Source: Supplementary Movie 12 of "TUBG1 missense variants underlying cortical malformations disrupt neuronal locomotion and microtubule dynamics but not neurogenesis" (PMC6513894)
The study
The authors ask how missense variants in the γ-tubulin gene TUBG1, found in people with malformations of cortical development, act on the developing mouse cortex and on microtubules in cultured cells, including fibroblasts from skin biopsies of affected subjects.

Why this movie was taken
It is one of three unrelated control fibroblast lines (Control 2), filmed for comparison with subject-derived fibroblasts carrying TUBG1 variants. The cells are living human fibroblasts transfected with EB3-GFP, a protein that binds the growing plus ends of microtubules; the moving spots it makes are called comets. Single panel, greyscale, one channel (EB3-GFP bright), spinning-disk confocal, 60x objective, 37 °C. Recorded for 2 min; the movie description says one image every 500 ms but the methods say every 200 ms, so the interval is unsure. The file has 601 frames, about half of them distinct. No clock, label or scale bar is visible in the frames seen.

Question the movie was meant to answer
How do EB3-labelled microtubule ends move in a control fibroblast, where, in what directions and how fast?

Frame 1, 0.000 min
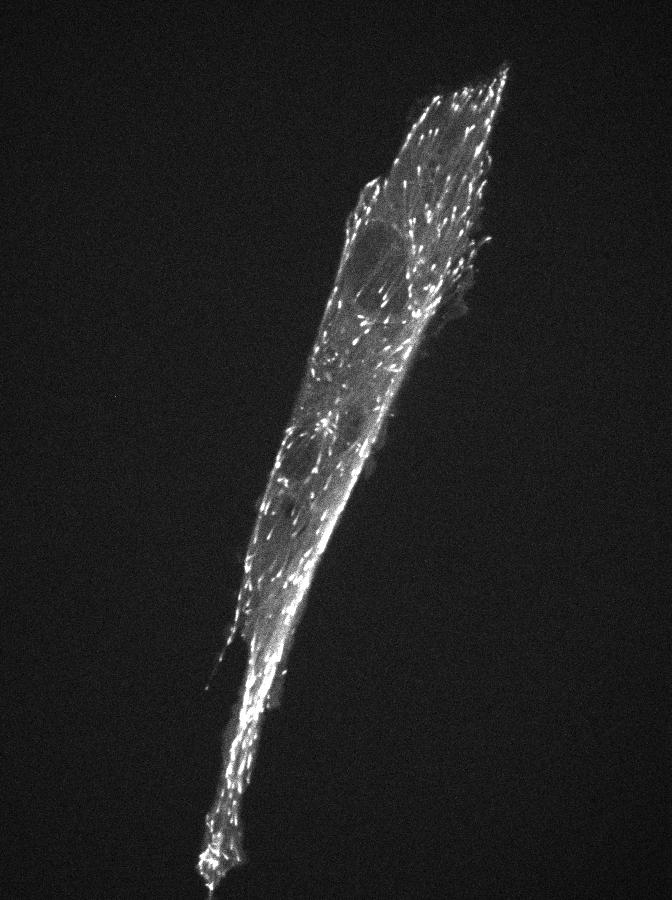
This control fibroblast is in interphase, and its microtubule array is growing throughout the cell. Microtubules are hollow polymers of αβ-tubulin. γ-Tubulin ring complexes, which contain the TUBG1 product, template new ones, largely at the centrosome, while the free plus ends alternate between growth and shrinkage. EB3 recognises the nucleotide state of freshly added tubulin and falls off as the lattice matures, so each EB3-GFP comet marks an end that is growing; paused and shrinking ends go unseen. The control sets the normal pattern and speed against which TUBG1-variant cells can be judged.

The cell is strongly polarised, with a broad end, a long body and a narrow tail. Most comets are streaks lying along its long axis, lining the lateral edges and crowding the tail, so microtubules probably run there as parallel tracks. The oval nucleus excludes much of the EB3-GFP; the comets crossing it must lie in cytoplasm above or below. In mid-cell, short comets splay from a bright focus, probably the centrosome, beside a second rounded dim area whose identity is unclear. Comets also occupy a thin side process, so growing microtubules enter even that. Direction and speed need later frames.

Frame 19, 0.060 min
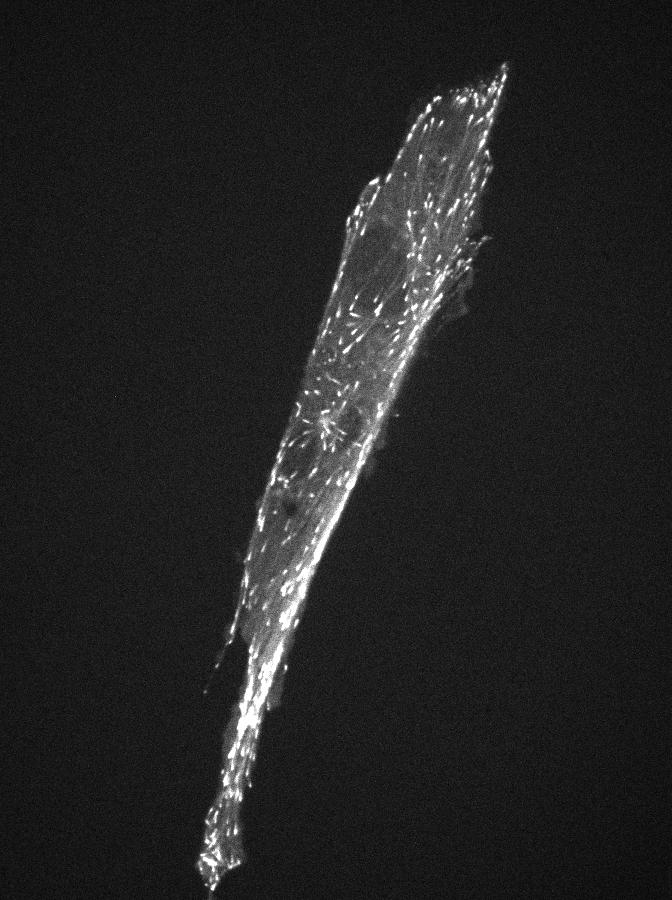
Microtubules are growing outward from the mid-cell focus, so it is an organising centre, quite possibly the centrosome. The few short comets there at the start have become a fuller aster, with separate EB3-GFP rays pointing in most directions and comets lying farther out, toward the nucleus as well as the tail. The focus itself stays in place. γ-Tubulin complexes are probably nucleating or anchoring minus ends there, but EB3 shows only the growing ends, so nucleation itself is not visible.

A second group of comets has fanned out beside the tail-facing side of the nucleus. Its ends run obliquely from over and beside the nucleus toward the thinly decorated edge and the tail, so these are microtubules diverging after passing the nucleus, and their origin lies on its far flank or beyond, not within the fan.

Comets in the tail and broad end change position but keep to the long axis, moving mostly toward the nearer cell end, so existing tracks appear to be guiding growth. The cell outline hardly changes, so the movement is microtubule assembly, not migration. Absolute speeds remain unmeasured without a scale or secure frame interval.

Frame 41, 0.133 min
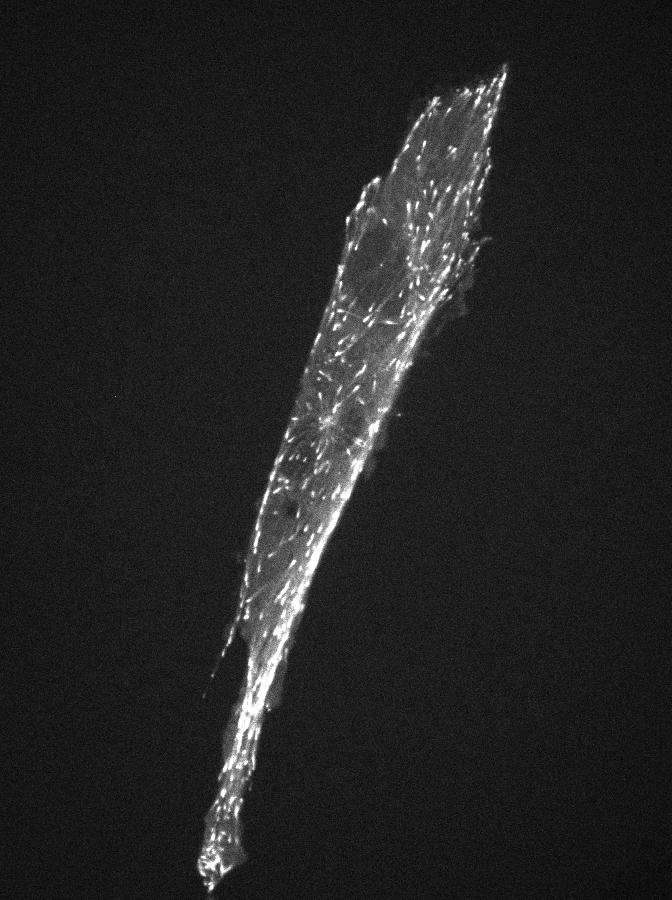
The mid-cell focus's crowded group of growing ends has dispersed outward, leaving fewer bright comets at a focus that has not moved. Streaks now occupy more of the cytoplasm toward the nucleus, and others trail off toward the tail, so one organising centre probably feeds both halves of the cell. Fine spokes still converge on the focus; these are probably microtubule lattices weakly decorated by EB3-GFP, which would mean that growth has moved outward while the minus ends stay anchored.

Between the focus and the nucleus, two streams now meet head-on. Ends from mid-cell run toward the nucleus and the densely decorated edge, while ends that have crossed beneath or over the nucleus run obliquely toward the thinly decorated edge and the tail. The mid-cell stream advances about half again as fast. Microtubules of opposite polarity therefore overlap here because two arrays meet, and no local source is needed. A few ends also grow crosswise along the tail-facing nuclear margin, perhaps because the nucleus deflects them.

Growth in the tail stays axial, and the cell outline holds, so the array is renewing itself inside a stable cell shape.

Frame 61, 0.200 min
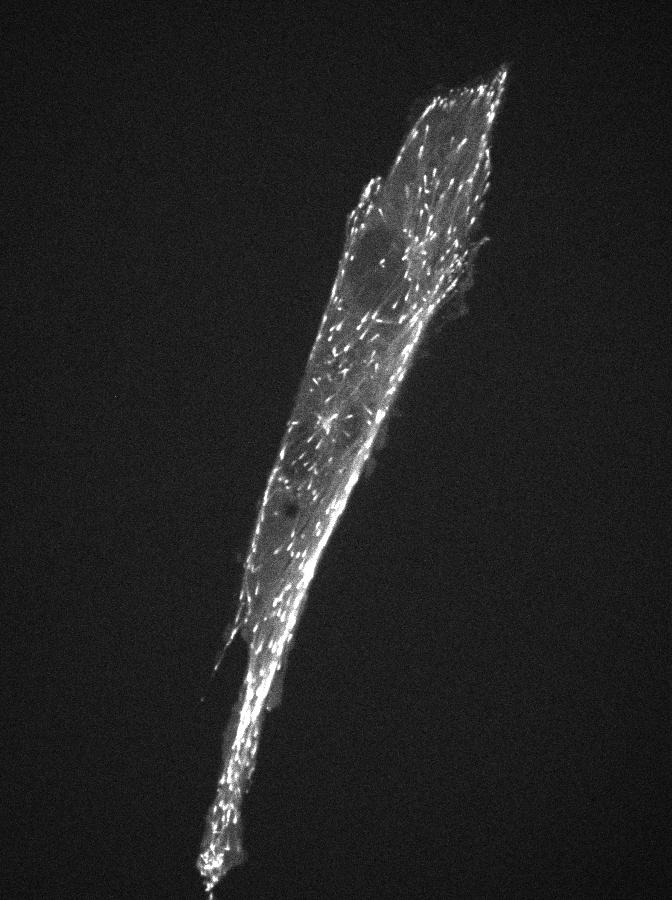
The mid-cell focus is still sending out growing plus ends. After the earlier group dispersed, short bright EB3-GFP comets have gathered around the same fixed focus and radiate from it, mostly late in this interval. The site therefore appears to supply growing ends repeatedly, which fits γ-tubulin complexes nucleating new microtubules. Regrowth of microtubules that had shrunk back could look the same. Ends leave the focus at a fairly even rate so far, so the gathering and thinning of its comets may be no more than chance clustering.

Comets have also collected along the nuclear flank facing the crowded cytoplasm. This could be another source, or microtubules funnelled through the narrow passage beside the nucleus. The crosswise streak at the tail-facing margin slows and hardly advances by the end, perhaps where it meets oblique tracks. A spot over the nucleus brightens almost in place, perhaps a microtubule growing steeply through the focal plane.

Comets still line the broad margin and occupy the tail tip and side process, so growing ends continue to reach the periphery while the cell keeps its shape.

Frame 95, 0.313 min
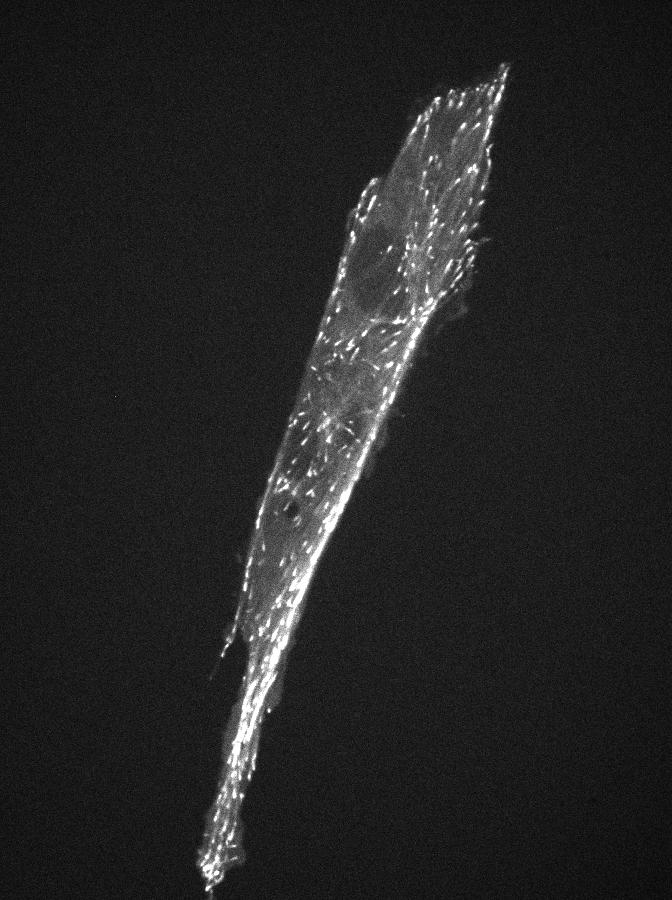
The mid-cell focus's latest group of growing plus ends is moving outward, as the earlier one did. The bright aster persists through the first half of the interval, then its core dims and its EB3-GFP comets lie farther out, leaving fine spokes converging on an unmoved focus. Ends nevertheless leave at about the same rate as before, so this looks like steady supply with chance clustering, and intermittent release is not required. The outflow is uneven in space: the cytoplasm just nuclear-side of the focus becomes sparse in comets, while short comets still fan toward the tail.

Some of these plus ends now gather beside the small dark, round structure on the tail side, perhaps a vacuole. Microtubules probably converge or bend around it, though local nucleation is possible.

Near the nucleus, crosswise growth continues along the tail-facing margin, suggesting a persistent track there. In the side process, the farthest comets have gone while bright ones occupy its base, so growth probably stopped near the tip as other ends followed. The cell body keeps its shape.

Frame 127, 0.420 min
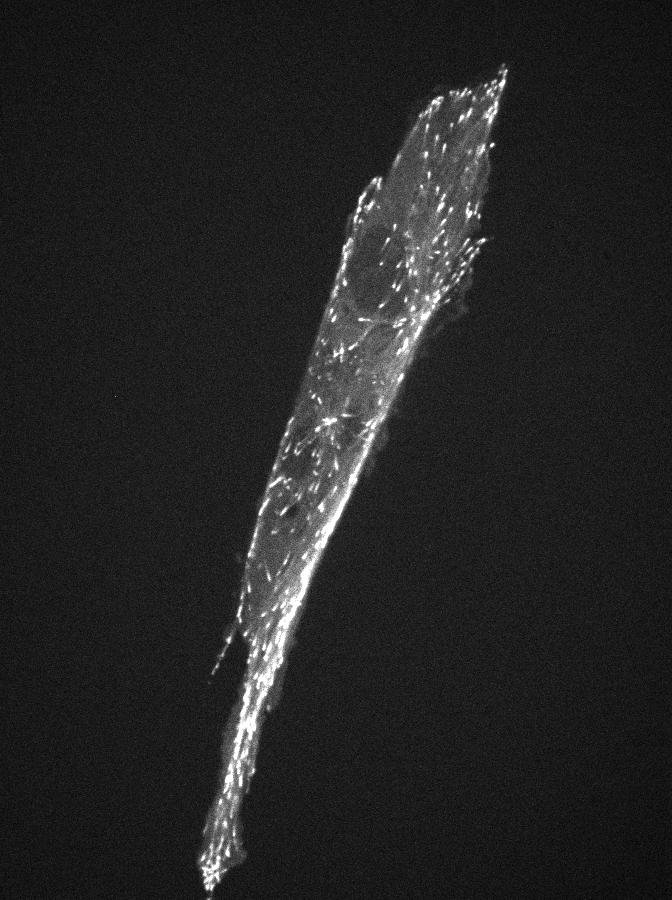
The mid-cell focus keeps supplying growing plus ends. As the last group spreads, a short-lived fan of comets appears on the side facing the densely decorated cell edge. The core then brightens again, and new rays surround the unmoved focus while earlier ends are still moving out, so output looks continuous.

Near the nucleus, the tail-side group has thinned. One plus end on the crosswise track stalls through the first half of the interval, then resumes growth toward the thinly decorated edge at an ordinary pace, so it had paused without shrinking visibly. Growth over the nucleus runs both ways. Ends near the nuclear flank head obliquely toward the tail, while at least one near the middle advances toward the broad end, including one that had earlier seemed fixed. These are probably separate microtubules passing above or below the nucleus.

In the side process, comets crowded at its base have spread toward the tip, supporting successive growth along a shared track. At the lateral protrusion beside the nucleus, rows of plus ends likewise reach its narrow point. The cell outline barely changes, so microtubules are renewing these extensions without visibly pushing them outward.

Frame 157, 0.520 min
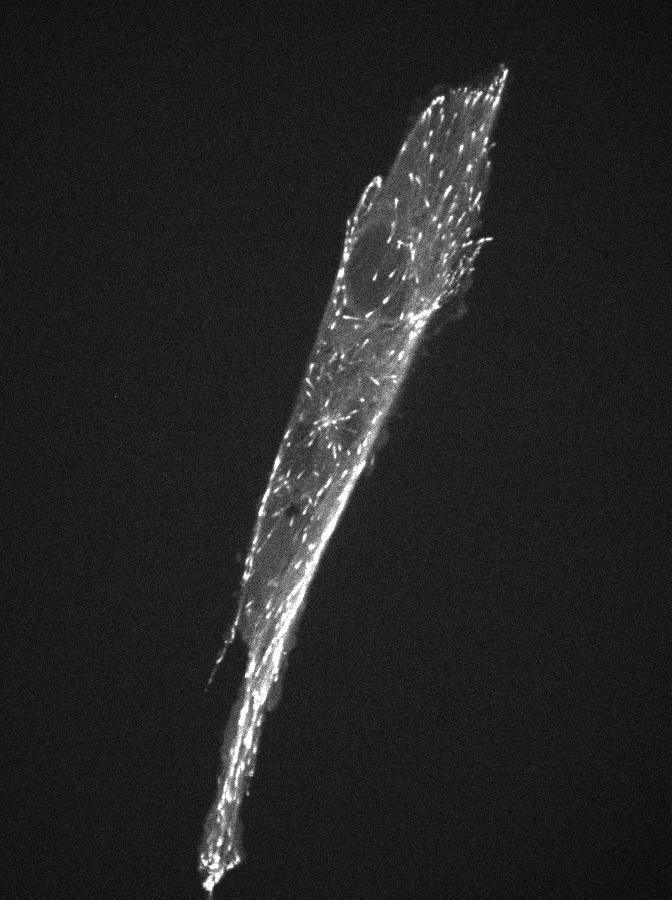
A growing plus end on the crosswise track beside the nucleus is advancing steadily toward the thinly decorated lateral edge. Its EB3-GFP comet follows the tail-facing nuclear margin at close to the typical pace of ends elsewhere in the cell, so the nucleus seems to steer this microtubule without obviously slowing it. Over the nucleus, several ends run obliquely toward the tail at a similar pace. On the nuclear flank facing the crowded cytoplasm, comets line up in a bent row, with one directed over the nucleus, so some microtubules leave the axial pattern there.

The mid-cell focus's core briefly thins, then bears a fuller ring of short rays, consistent with continuing, uneven output. Between it and the nucleus, the compact comet group has broken up into scattered ends pointing several ways, as expected where ends arriving past the nucleus meet those coming from mid-cell.

Plus ends also reach slightly farther into the side process and the lateral protrusion's point, but the cell body holds its shape.

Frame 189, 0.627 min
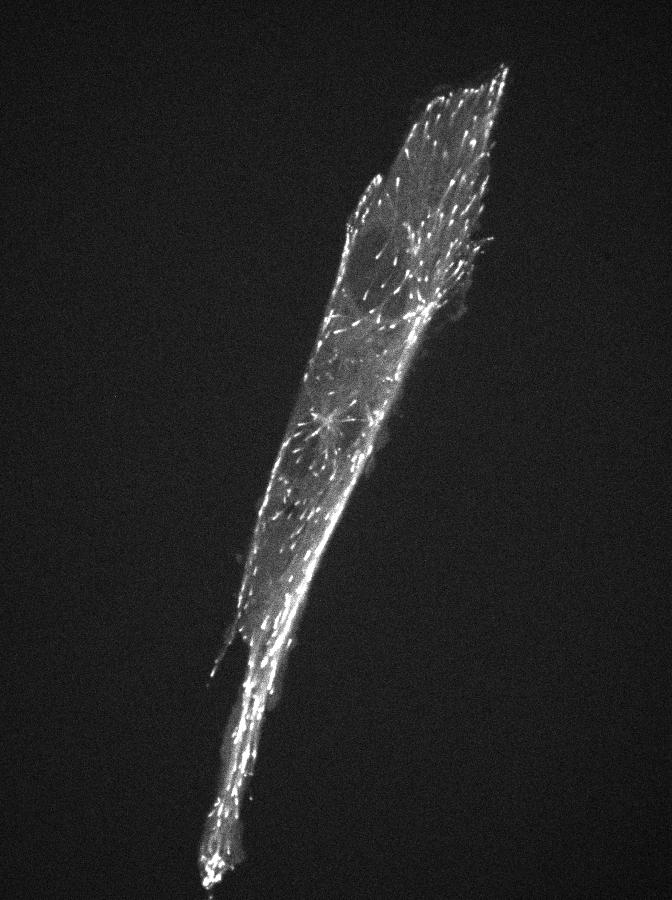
The mid-cell focus is now feeding a fuller, longer-rayed aster, while the cytoplasm between it and the nucleus has lost most of its growing ends. The scattered comets there have thinned to a few faint ones, so few ends are arriving from either side. A small star of EB3-GFP has appeared at the densely decorated edge level with the focus. It is probably mid-cell plus ends meeting and turning along the edge bundle; brief nucleation there is possible but less likely.

The crosswise growing end has reached the thinly decorated lateral edge, and several others now follow in a row under the nucleus, so this is a shared route rather than one unusual microtubule.

Over the nucleus, most comets taper back toward the nuclear flank and the broad end with their bright tips facing the tail, and they advance obliquely tailward. The flank side is therefore where these microtubules come from. In the side process, the farthest comets have vanished as another end advances behind them.

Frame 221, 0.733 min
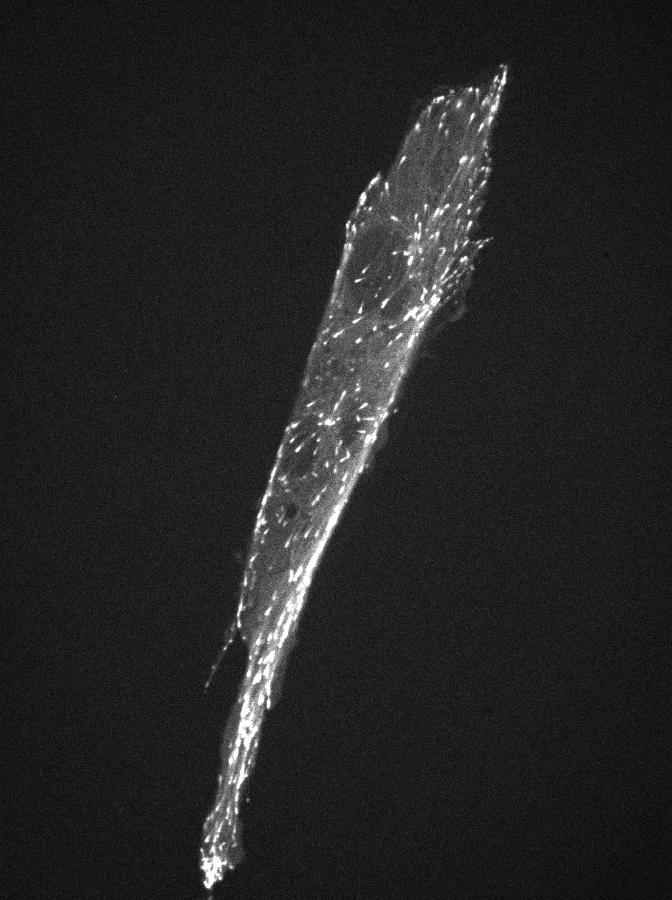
A second radiating group of growing plus ends is now plain on the nuclear flank facing the crowded cytoplasm. EB3-GFP comets tighten into a small star there early in the interval and persist, some pointing across toward the nucleus and others toward the broad end. Ends were already leaving this flank before, so the star makes an existing source easier to see. It could be non-centrosomal, perhaps at Golgi membranes, but long microtubules crossing and bending in this narrow passage could look similar.

From the tail-side part of that flank, several ends run obliquely beneath the nucleus toward the thinly decorated edge, while those over the nucleus advance toward the tail at close to the usual pace. The flank therefore sends growth to both halves of the cell.

The mid-cell focus's long rays have separated into outlying comets while its core re-brightens, so output continues. The star at the nearby edge has loosened, which favours passing ends over a lasting source there. The broad end's interior now holds fewer comets, but its margins remain occupied, and ends again reach far along the side process.

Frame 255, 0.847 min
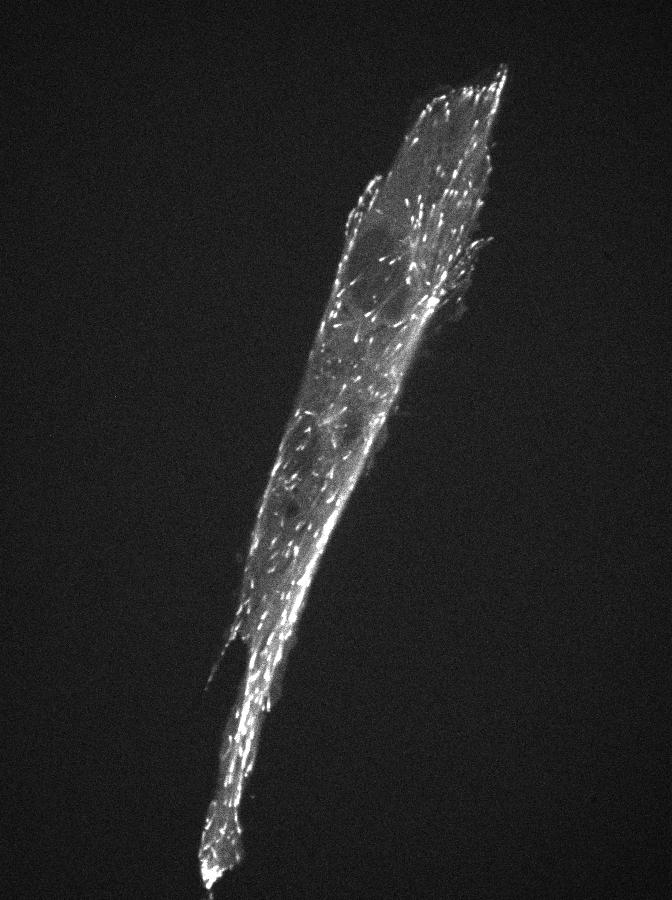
The mid-cell focus has dimmed, although growing plus ends still leave it. Its aster is full early in the interval, then the rays move out and its core loses brightness, leaving weak spokes on a fixed centre. Fewer comets now sit at the core itself. Bleaching alone is unlikely, because comets elsewhere stay bright.

Some of these ends probably went nuclear-side, where the nearly empty cytoplasm has regained scattered short comets. Others come past the nucleus, where one end from the crosswise group now points toward the tail.

On the nuclear flank, the star stretches into a row and then a fan of roughly parallel ends directed toward the broad end, so fewer ends are radiating in other directions for the moment. One comet crossing the nucleus's tail-side part trails a faint line, probably its microtubule lattice, back to that flank, so this microtubule at least runs from there.

In the tail, the crowded cluster has thinned to the margins and extreme tip. The ends slow sharply as they near the tip, as EB1-marked ends do toward the margin of other fibroblasts (PMC4962100), so the boundary probably stops their growth.

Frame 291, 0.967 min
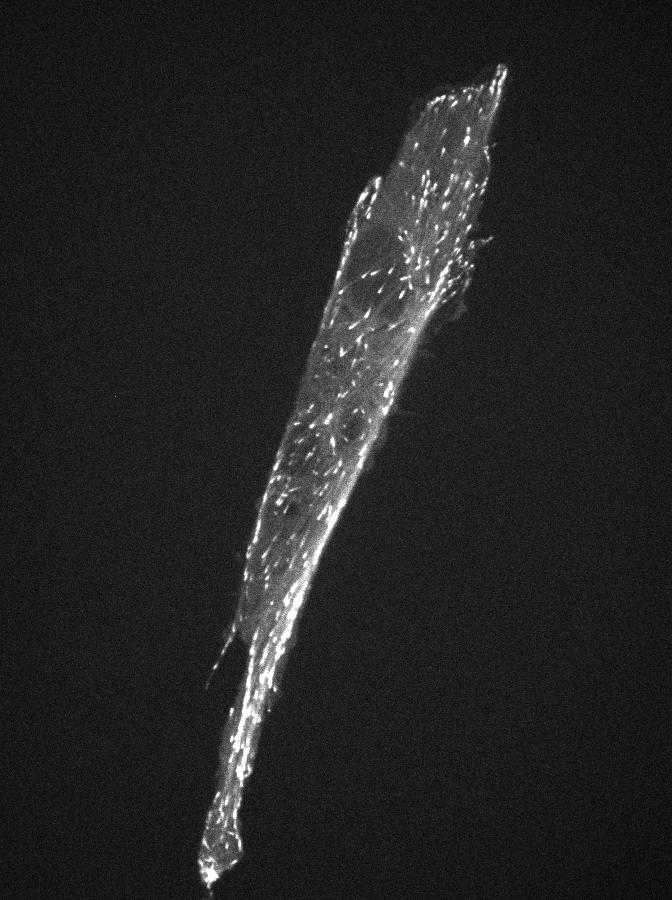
The nuclear flank is releasing growing ends again. As the earlier fan moves on into the thinly populated interior of the broad end, short EB3-GFP comets regroup beside the nucleus, some pointing toward the broad end and others across the nucleus. Several of those over the nucleus trail faint lines back to this flank, probably their microtubule lattices, and advance obliquely toward the thinly decorated edge at about the cell's typical pace. Repeated, divergent output strengthens the case for a nucleating or anchoring site here, perhaps Golgi membranes, but EB3 cannot exclude regrowth of existing microtubules passing through.

The mid-cell focus brightens again and bears short rays, then dims as they spread, so that few comets sit on it by the end. Some comets now skirt the neighbouring rounded dim area, so that structure probably obstructs microtubules. Scattered ends have also refilled the cytoplasm on the nuclear side.

Axial growth continues along the edges and tail, and the cell keeps its shape.

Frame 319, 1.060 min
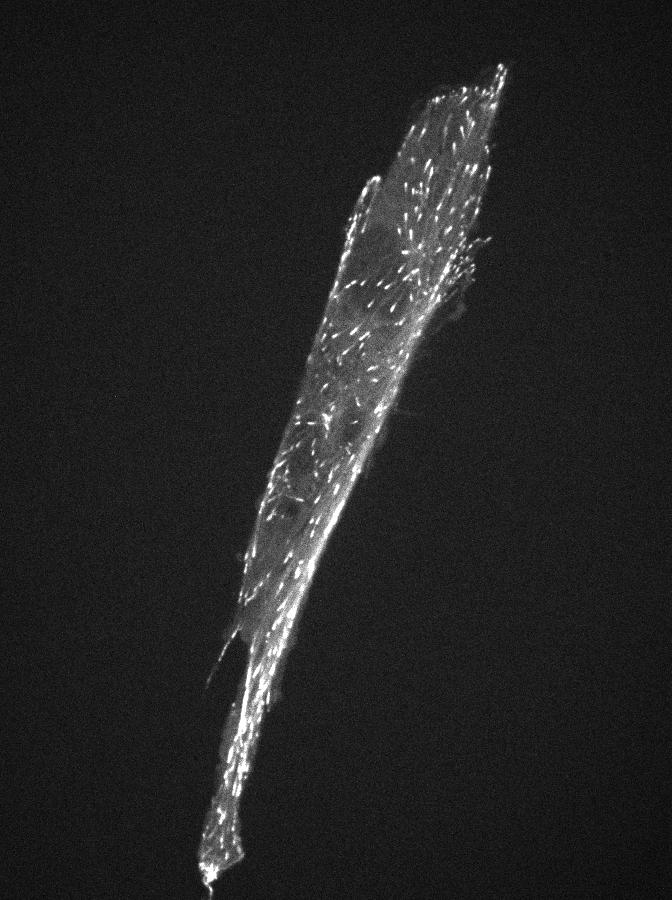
The nuclear flank now works as a clear radial focus. EB3-GFP comets spread from it through the broad end's interior, while others cross the nucleus, and by the end short rays and faint spokes converge beside the nucleus much as they do at mid-cell. Repeated emission from nearly the same place favours nucleation or anchoring over passing ends. It also leaves open which focus is the centrosome: either could be, and the other a Golgi-like site, and only a centriole marker would tell.

Over the nucleus, plus ends advance in file toward the thinly decorated edge, with followers taking the leaders' places. Beyond it, several nearly parallel ends now slant toward the tail with faint trails behind them, so this flank probably feeds the mid-cell too.

The mid-cell focus is at a low point: its core brightens, but few ends leave it and its surroundings hold fewer growing ends than at any earlier time. One end nearby grows crosswise past the small dark structure, and others slant toward the thinly decorated edge, while the cell keeps its shape.

